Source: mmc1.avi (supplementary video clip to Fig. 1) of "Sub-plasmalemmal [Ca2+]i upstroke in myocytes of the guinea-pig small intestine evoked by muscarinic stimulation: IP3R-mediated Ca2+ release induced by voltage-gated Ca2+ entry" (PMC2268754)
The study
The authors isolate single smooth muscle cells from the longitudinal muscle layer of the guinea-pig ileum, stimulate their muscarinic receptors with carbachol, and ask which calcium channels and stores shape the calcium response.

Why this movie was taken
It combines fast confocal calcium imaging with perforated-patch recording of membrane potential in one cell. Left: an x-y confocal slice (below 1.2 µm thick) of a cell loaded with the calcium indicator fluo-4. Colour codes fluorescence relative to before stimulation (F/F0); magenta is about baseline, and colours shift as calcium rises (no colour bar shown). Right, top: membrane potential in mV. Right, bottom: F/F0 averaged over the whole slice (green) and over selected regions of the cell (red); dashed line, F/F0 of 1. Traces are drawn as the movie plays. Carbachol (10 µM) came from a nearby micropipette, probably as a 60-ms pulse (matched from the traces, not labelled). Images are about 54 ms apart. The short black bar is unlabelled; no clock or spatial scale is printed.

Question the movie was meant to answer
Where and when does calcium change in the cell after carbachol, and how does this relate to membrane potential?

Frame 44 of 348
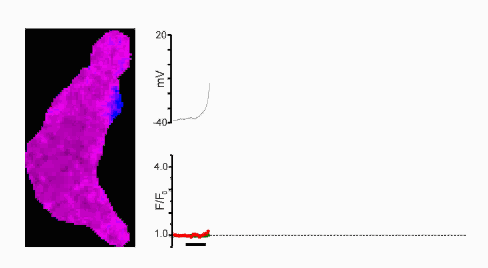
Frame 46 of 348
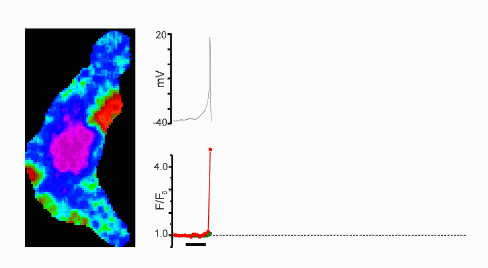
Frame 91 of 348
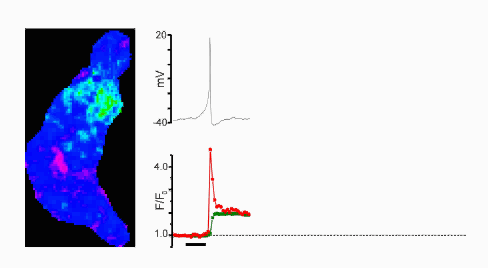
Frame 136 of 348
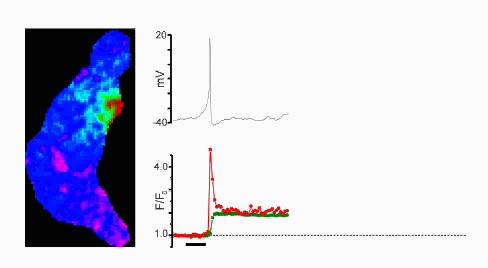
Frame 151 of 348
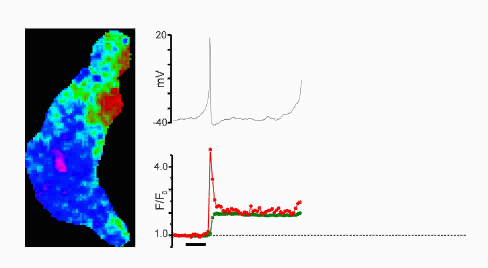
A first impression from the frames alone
Two behaviours of membrane site: one keeps flaring after the spike, others respond only with it. Seen: several intense foci appear together at the first spike, but the convex foci fade within a few images and that flank later drops toward baseline. The concave focus remains and flares repeatedly for about 2 s at nearly constant voltage. The convex flank rises strongly again with the second spike, so it was not permanently exhausted. Known: smooth muscle contains preferred, frequently discharging release sites. Inference: spike-locked sites may be L-type channel clusters or ryanodine receptors needing entry, while the persistent site may have more IP3 receptors or a better-filled store.

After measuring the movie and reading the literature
One calcium site stays busy between spikes
In one gut muscle cell, several spots under the membrane release calcium with each electrical spike and one stays raised and flickering for about two seconds after a weak pulse, but two of the three quieter spots also flare once without a spike, so they need not be a different kind of site.

No blocker or stain was applied to this cell, so which channels its sites use is untested; everything below rests on one cell and two pulses.

When this gut muscle cell fires an electrical spike after carbachol, calcium leaps up at several spots just beneath its membrane. The first reader saw one spot, on the concave side, stay busy afterwards while convex ones went quiet, and proposed two kinds of site.

The first half stands. Decoded with the published colour bar, the concave site reached about 4.5 at the first spike and three convex sites 3.2-3.7. Two images later the convex sites were near 2.5. Over the plateau the concave site averaged 2.96 against 1.91-1.99, and fluctuated more (SD 0.26 against 0.04-0.14). Voltage stayed near -36.5 mV and did not track the flicker. At the second spike the convex sites rose by 1.7-2.25, so they were not exhausted.

The claim that the others respond only with the spike fails for two of three. One convex site flared alone at frame 126 and another at frame 131, as large as concave flares, the second as a slow depolarisation began; the third never clearly did. Isolated large flares numbered three at the concave site against one, one and none, too few to prove different rates.

The companion movie shows the same cell under a later, longer pulse. The spots recur in place (map correlation 0.68). The concave site fires once before the pulse, as nearly as the figure lets me place it, and a convex site fires before any spike. In a matched window after the first spike, the concave lead was 0.8-1.0 in the first movie and about 0.1 in the second. Against my reading, the concave site edged ahead again just before the second spike and gained most from it, and six images between spikes cannot test two seconds of persistence.

The best explanation is ordinary: fixed release sites differing by degree, one very active after the weak pulse. The paper reports fixed positions, cites frequent discharge sites, pools all sites in one trace and prints the contrast in its gallery. Its drug tests in other cells show that the spike-linked response survives ryanodine-receptor block and needs IP3 receptors and L-type entry.

One caution: images at spike onset brighten rightwards, as expected if those lines were scanned later, so 'concave first' is unsafe. Scan timing cannot produce two seconds of persistence.

Repeated weak pulses with per-site traces and separate blockers would decide whether a spike can push a site into a lasting active state.

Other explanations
1. Two site classes with different channels, as first proposed (about 15%). For: C's 2-s elevation; V3 shows no clear spike-free flare; C leads at the second spike of mmc2. Against: 2 of 3 convex sites flare without spikes at amplitudes like C's; V1 exceeds C at the first spike of mmc2 and C's lead is nearly gone in the matched window. A ryanodine-receptor basis for the spike-locked sites conflicts with the paper's tetracaine/ryanodine result in other cells. Not testable here: blockers or staining in this cell.

2. Local geometry, such as a thicker store or slow removal, keeping C high (about 10%). For: the raised zone extends across the cell from C. Against as sole cause: C falls to 2.33 and rebounds to 3.64 within the plateau.

3. Carbachol or patch-pipette position (about 5%). Positions are not given beyond 100-200 µm for carbachol, so a contribution cannot be excluded. Against: C fires before the pulse in mmc2 (approximate alignment) and does not persist after its first spike.

4. Artefact (below 5% for persistence). Scan timing matters for 'concave first': images at spike onset show a left-to-right gradient (frame 44, frame 151, mmc2 frame 99; x correlation 0.56-0.65), consistent with later-scanned lines seeing a later moment, though a real side bias could do the same. It cannot make 2 s of persistence. Edge movement is unlikely because the focus reaches well inside the cell and wortmannin was used, but the fixed display mask prevents a direct test. Saturation is excluded: mmc2 reads above 7.

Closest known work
Nearest, opened: PMC2268754 (source). Same cell, fixed sites, spike-coupled release; its Introduction summarises the idea of spontaneously active frequent discharge sites made busier by muscarinic stimulation. Left as new: per-site time courses between spikes, spike-free flares at 2 of 3 convex sites, and C's lead present after one pulse and almost absent in the matched window after the next. The earlier spark paper (its ref. 14) was not found in the open search and not read, so it may already contain more of this.

PMC5702060 (opened by passages): HEK293 cells; carbachol puffs at immobile sites, more carbachol raises puff frequency without new sites. Differs: non-excitable cells, no spikes.

PMC12126608 (opened by passages): resistance-artery smooth muscle; voltage-gated entry triggers IP3-receptor-dependent waves, ryanodine-receptor block without effect. Differs: sustained high potassium, no site-by-site comparison seen in the passages read.

PMC6930021 (abstract only): review of arterial calcium sparks. Bladder and vas deferens 'hot spot' papers are known here only through the source's citations.

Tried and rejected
Calibration against the green trace: rejected, because at frame 46 the trace reads about 1.05 while the decoded slice mean is 2.26; the figure colour bar was used instead, and the mismatch is unexplained (perhaps a lagging trace). Voltage as driver of C's flicker: no clear correlation. 'Concave side fires first': not relied on because of scan timing. A frequency difference between sites: counts too small. Second plateau of mmc1: V2-region events at frames 179 and 229 (+0.6, +0.5) and one at C (frame 179, +0.58), but the colour scale is compressed there, so not used. Eight literature searches did not return the older ileum spark papers.

